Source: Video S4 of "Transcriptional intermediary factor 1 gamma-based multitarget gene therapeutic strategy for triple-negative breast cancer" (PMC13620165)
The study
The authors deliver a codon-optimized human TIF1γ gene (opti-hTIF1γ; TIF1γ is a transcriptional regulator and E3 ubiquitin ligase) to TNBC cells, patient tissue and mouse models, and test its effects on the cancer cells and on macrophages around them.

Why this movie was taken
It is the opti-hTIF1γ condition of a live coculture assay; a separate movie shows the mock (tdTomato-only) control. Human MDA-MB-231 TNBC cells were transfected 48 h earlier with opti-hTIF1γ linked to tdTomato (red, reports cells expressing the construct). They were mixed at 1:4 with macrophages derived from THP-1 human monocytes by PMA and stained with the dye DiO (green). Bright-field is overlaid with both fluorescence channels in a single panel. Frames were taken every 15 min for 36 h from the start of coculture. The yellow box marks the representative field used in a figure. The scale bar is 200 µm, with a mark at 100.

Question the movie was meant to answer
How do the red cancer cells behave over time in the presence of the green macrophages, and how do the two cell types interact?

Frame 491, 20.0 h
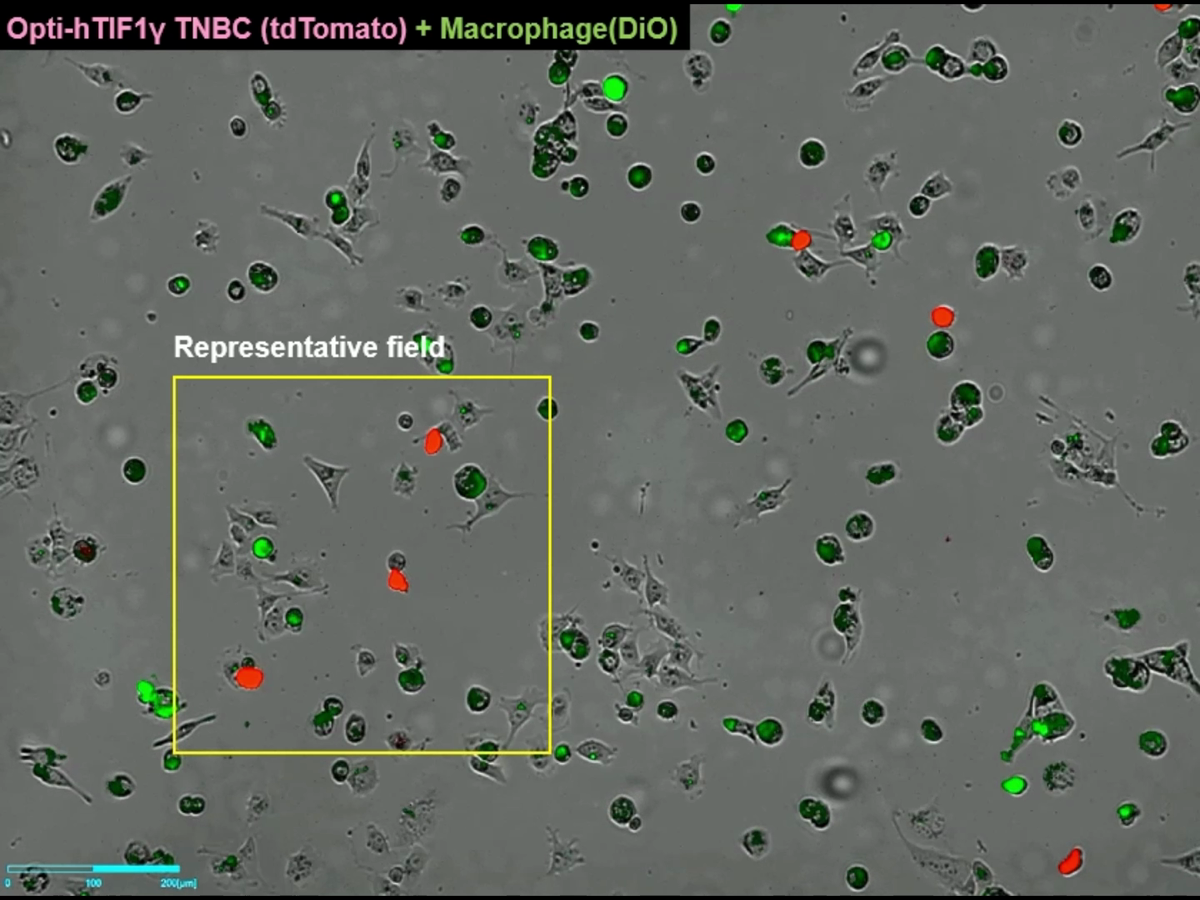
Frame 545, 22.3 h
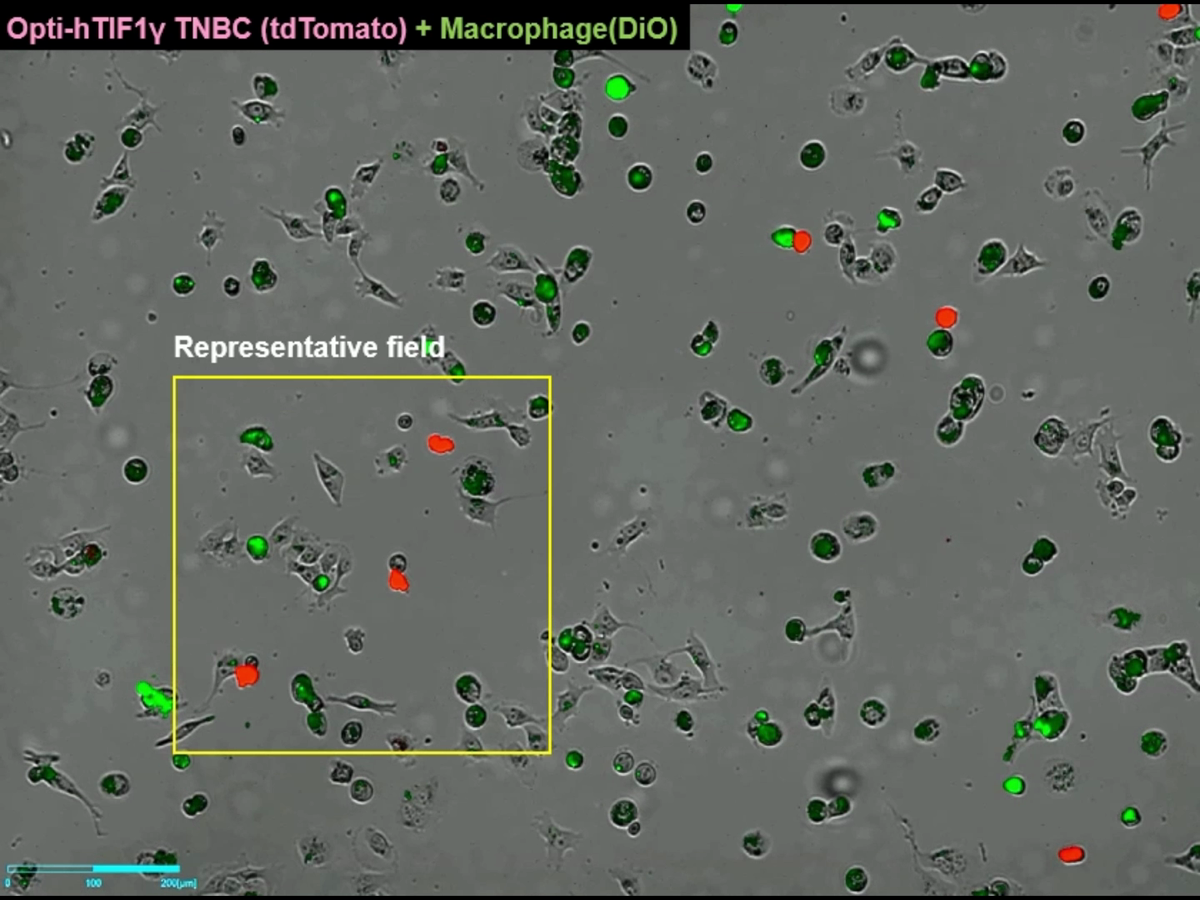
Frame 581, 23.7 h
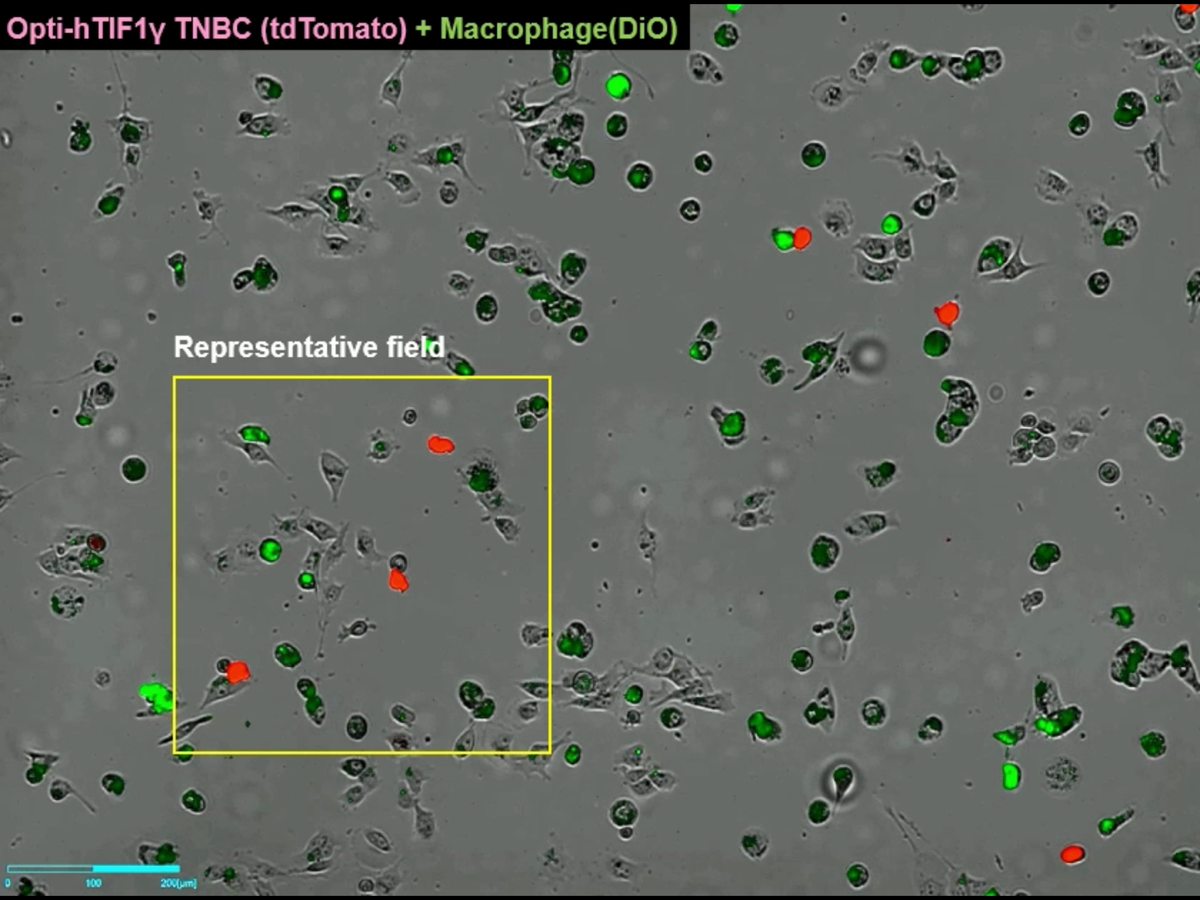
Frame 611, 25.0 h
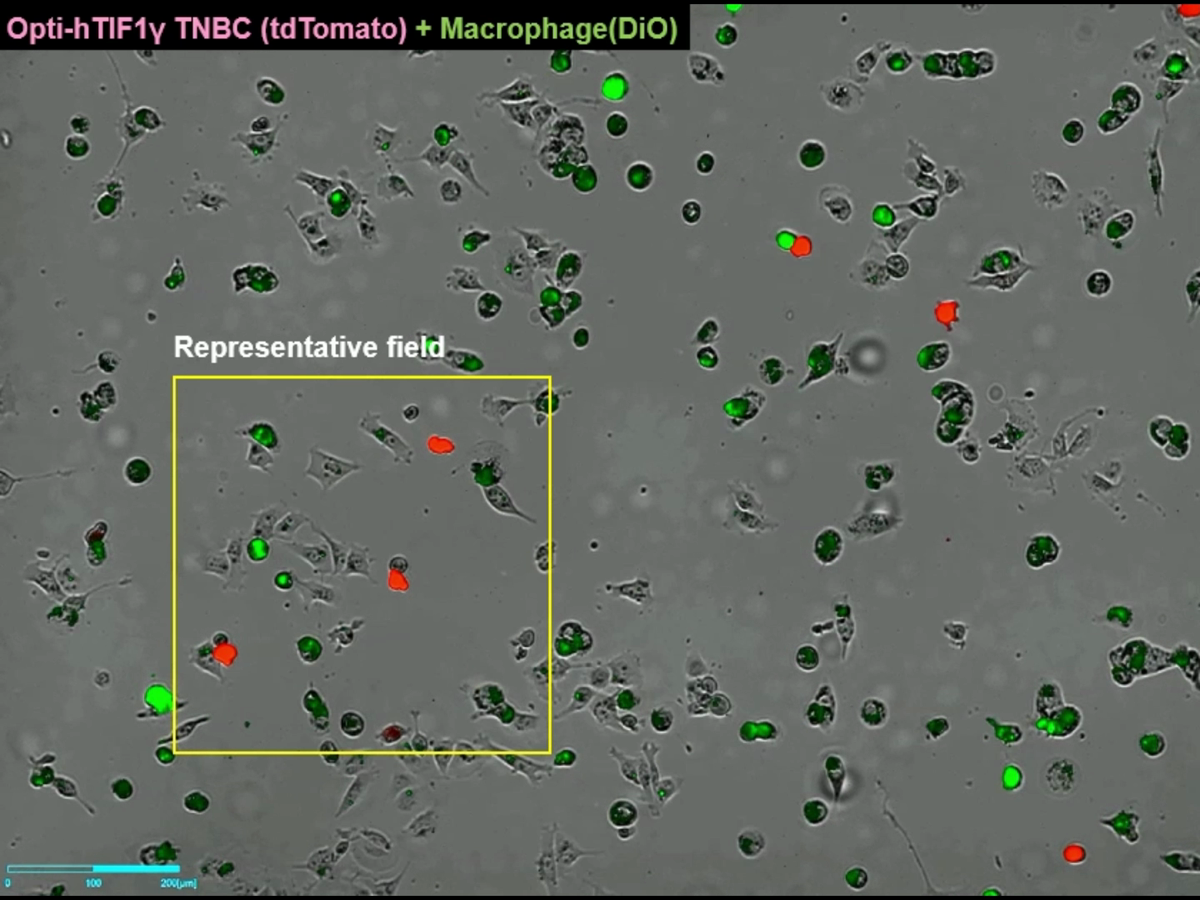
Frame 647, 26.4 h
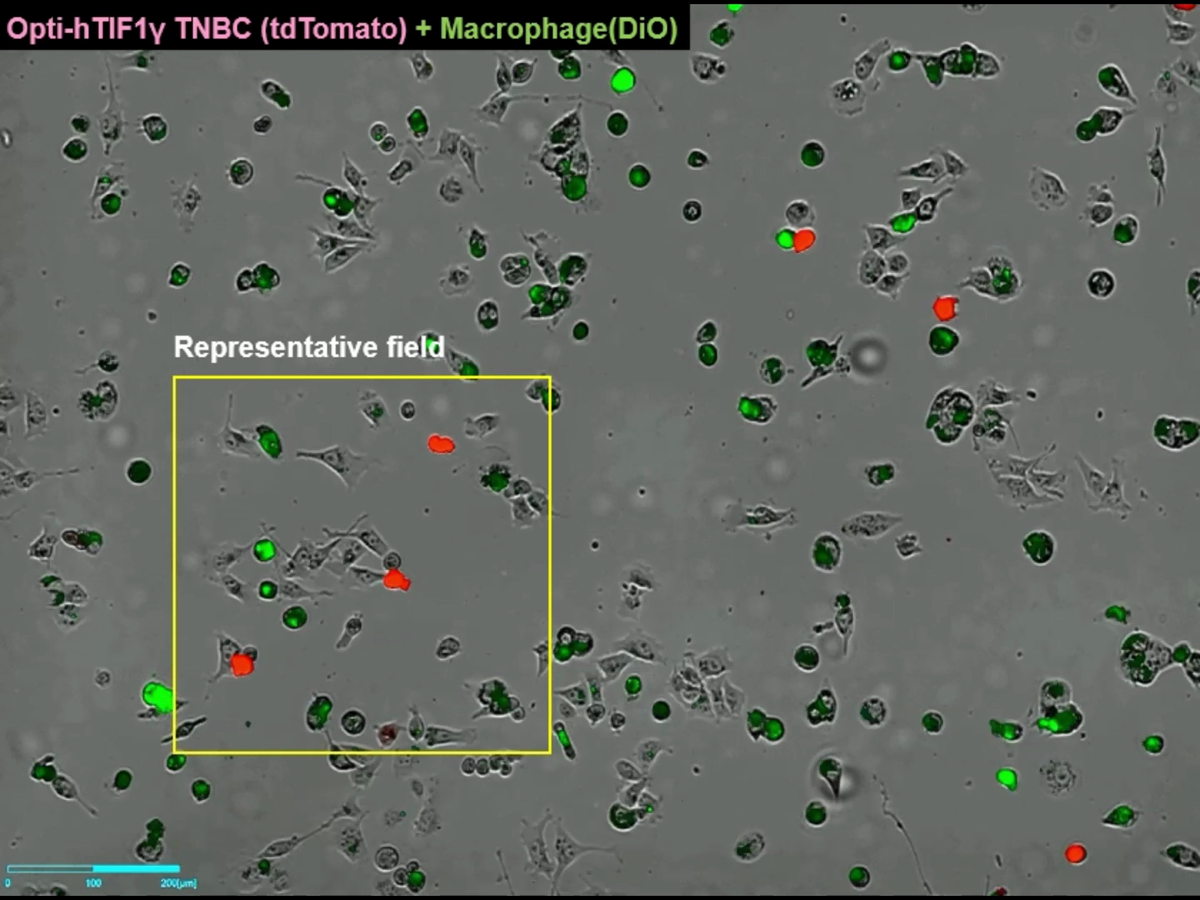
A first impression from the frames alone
Separated bright cancer cells lose their smooth round outline at about the same time, hours before the death wave. At 18.5 h the upper and lower-left cells are still nearly smooth spheres. Around 19.5-21.6 h the upper cell becomes polygonal then kidney-shaped, the lower-left cell polygonal and lobed, the central taper a fixed triangle, and the spiky cell starts to put out knobs (about 20.8 h). All stay fully bright, and tdTomato loss begins only at 26.7-28.6 h in the three field cells. The cells are hundreds of micrometres apart with different neighbours. A shared shape change while protein is retained suggests a common internal stage (cortical contractility, caspase commitment, osmotic stress) or a signal in the medium. This is inference: the notes treated each change as separate pulling or blebbing. The lower-right cell was irregular from the start and does not report on this, and the central taper began earlier, so the synchrony is approximate.

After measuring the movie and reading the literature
Bright cells lose roundness at separate times
Four of seven bright cancer cells carrying the therapeutic gene clearly lose their round outline hours before any red protein is lost, but at times spread over about five hours or more and in different ways, so no shared clock is shown; one of them kept its bent shape for about five hours after its neighbour had gone.

The shape changes are real in four of seven bright cells; the shared clock is not shown. No death, tension or osmotic reporter was imaged, so cause cannot be tested here.

After removing held frames I tracked seven cells. The upper cell stays round until 18.7-18.8 h, then becomes oval and kidney-shaped. The lower-left disc becomes a pentagon at about 19.3 h, with a weaker circularity step at 20.6 h. The central cell points at its attached neighbour from about 12 h, partly recovers, and steps down at 17.2 h. The spiky cell shows spikes at about 20.8 h, rounds again, and loses its outline at 22.6 h. Of the other three, one changes little, one rounds up, and one was lost early. The four steps span 5.4 h; p is about 0.05 for cells picked after the fact. Red is retained through the change in all four, within the limit of a near-saturated display.

Neighbours are involved in at least three. Crawling green-speckled cells touch and move the upper cell as it deforms, a neighbour detaches in the frame when the lower-left cell changes, and the central beak points at its partner. These are coincidences in time and place, not proof of pulling, since most cells are touched nearly always. The spiky cell looks like blebbing.

Contact alone is not enough. From 12 to 18 h the upper cell was touched in 92% of frames and stayed almost round; from 21.6 to 26.4 h it was touched in none of 19 and stayed bent. This is one cell. Two others never lost contact and cannot test it.

The controls speak against specificity. A mock cell flattened against macrophages at the same hours and rounded again. Without macrophages, automatic loss of roundness was not rarer in mock (0.048 per cell-hour) than in opti (0.032), though tracking in those crowded movies is poor and they end earlier after transfection.

The simplest account is asynchronous change, shaped by individual contacts; whether each cell also lost its ability to spring back is open. The source paper reports apoptosis, shrinkage, fragmentation and engulfment but, in what I read, no outline timing. Its figures could not be viewed, and Fig. 7g may show these cells. Contractile collapse and stiffness change in dying cells are known. The decisive test: press round opti and mock cells with a calibrated probe at set times, with a caspase-3/7 reporter, and ask whether they spring back.

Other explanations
1. Shared internal stage or medium signal (about 10%). For: upper and lower left change within about 0.6 h by eye, the pair cell shrinks near then, p 0.05 for four cells. Against: central earlier, spiky later, lower right in the opposite direction, forms differ.
2. Independent loss of shape recovery or tension in individual cells (about 25%; can coexist with the best explanation). For: upper persists bent without contact, 1 of 1 cell where this could be tested after neighbour-linked change. Against: central and lower left never lost contact, so cannot test it; contact force unknown; central recovered in part from its first beak.
3. Neighbour force alone (about 30%; overlaps the best explanation). For: matching neighbour events in 3 of 4. Against: persistence in upper; spiky.
4. Imaging artefact (about 4%). Steady red, change in single cells at different times and matching bright-field edges argue against it. Saturated display makes red shape a threshold outline.
5. Osmotic shift (about 3%). No common step in the tracked red cells; macrophage outlines were not measured.

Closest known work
Nearest opened: PMC8087448 (passages): apoptotic fibroblasts contract and bleb when ROCK1 is cleaved, and collapse into less orderly corpses when it cannot be. Same: outline change in dying cells through contractility. Differs: fibroblasts, TNFα/CHX, minutes, no macrophages.
PMC12342840 (passages): pre-apoptotic cancer cells stiffen and round under oxidative stress (AFM). Same: mechanical change before death. Differs: colon and pancreas lines, no test of recovery after deformation.
PMC13620165 (source, passages): same cells; apoptosis, shrinkage, fragmentation, engulfment.
PMC8585483 (abstract only): macrophages constrict opsonised targets. PMC12873970 (abstract only): simulated phagocytosis of deformable targets.
Left as new: one cell's permanent bend after neighbour contact, hours before red loss. It is a single example.

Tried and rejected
Measurements against a transgene-specific or synchronous reading:
1. Without macrophages, loss after at least 4 h round was 20 in about 630 at-risk cell-hours for opti (S2, 0.032 per h) and 11 in about 227 for mock (S1, 0.048 per h). Mock is not lower. Crowding and track merging make both rates unreliable. They end at 56 h after transfection; the S4 changes fall at about 65-71 h, so the ages do not match.
2. Automatic losses in S4: 3 (19.4, 20.9, 22.8 h), with 6 round episodes showing no sustained loss; in S3: 4 (13.3, 19.5, 23.4, 34.0 h) with 12 such episodes. Fractions are similar. The S3 19.5 h event is a cell under the scale bar.
3. A mock cell (S3) went from eccentricity 0.35 to 0.73 at 18-24 h and back to 0.45-0.54 by 27-36 h: the same hours, no transgene.
4. Bright-field rim brightness declined gradually in spiky and pair cells, no common step.
5. Solidity steps: R2 0.12-0.33, too weak to time onset.
6. Upper already shows slight flattening at frames 419-425, so its 'no mark' phase is not perfect.
7. Held frames removed.
Not run: blinded contact-matched recovery test across all mock and opti round cells; the tool allowance was used up to the last call.

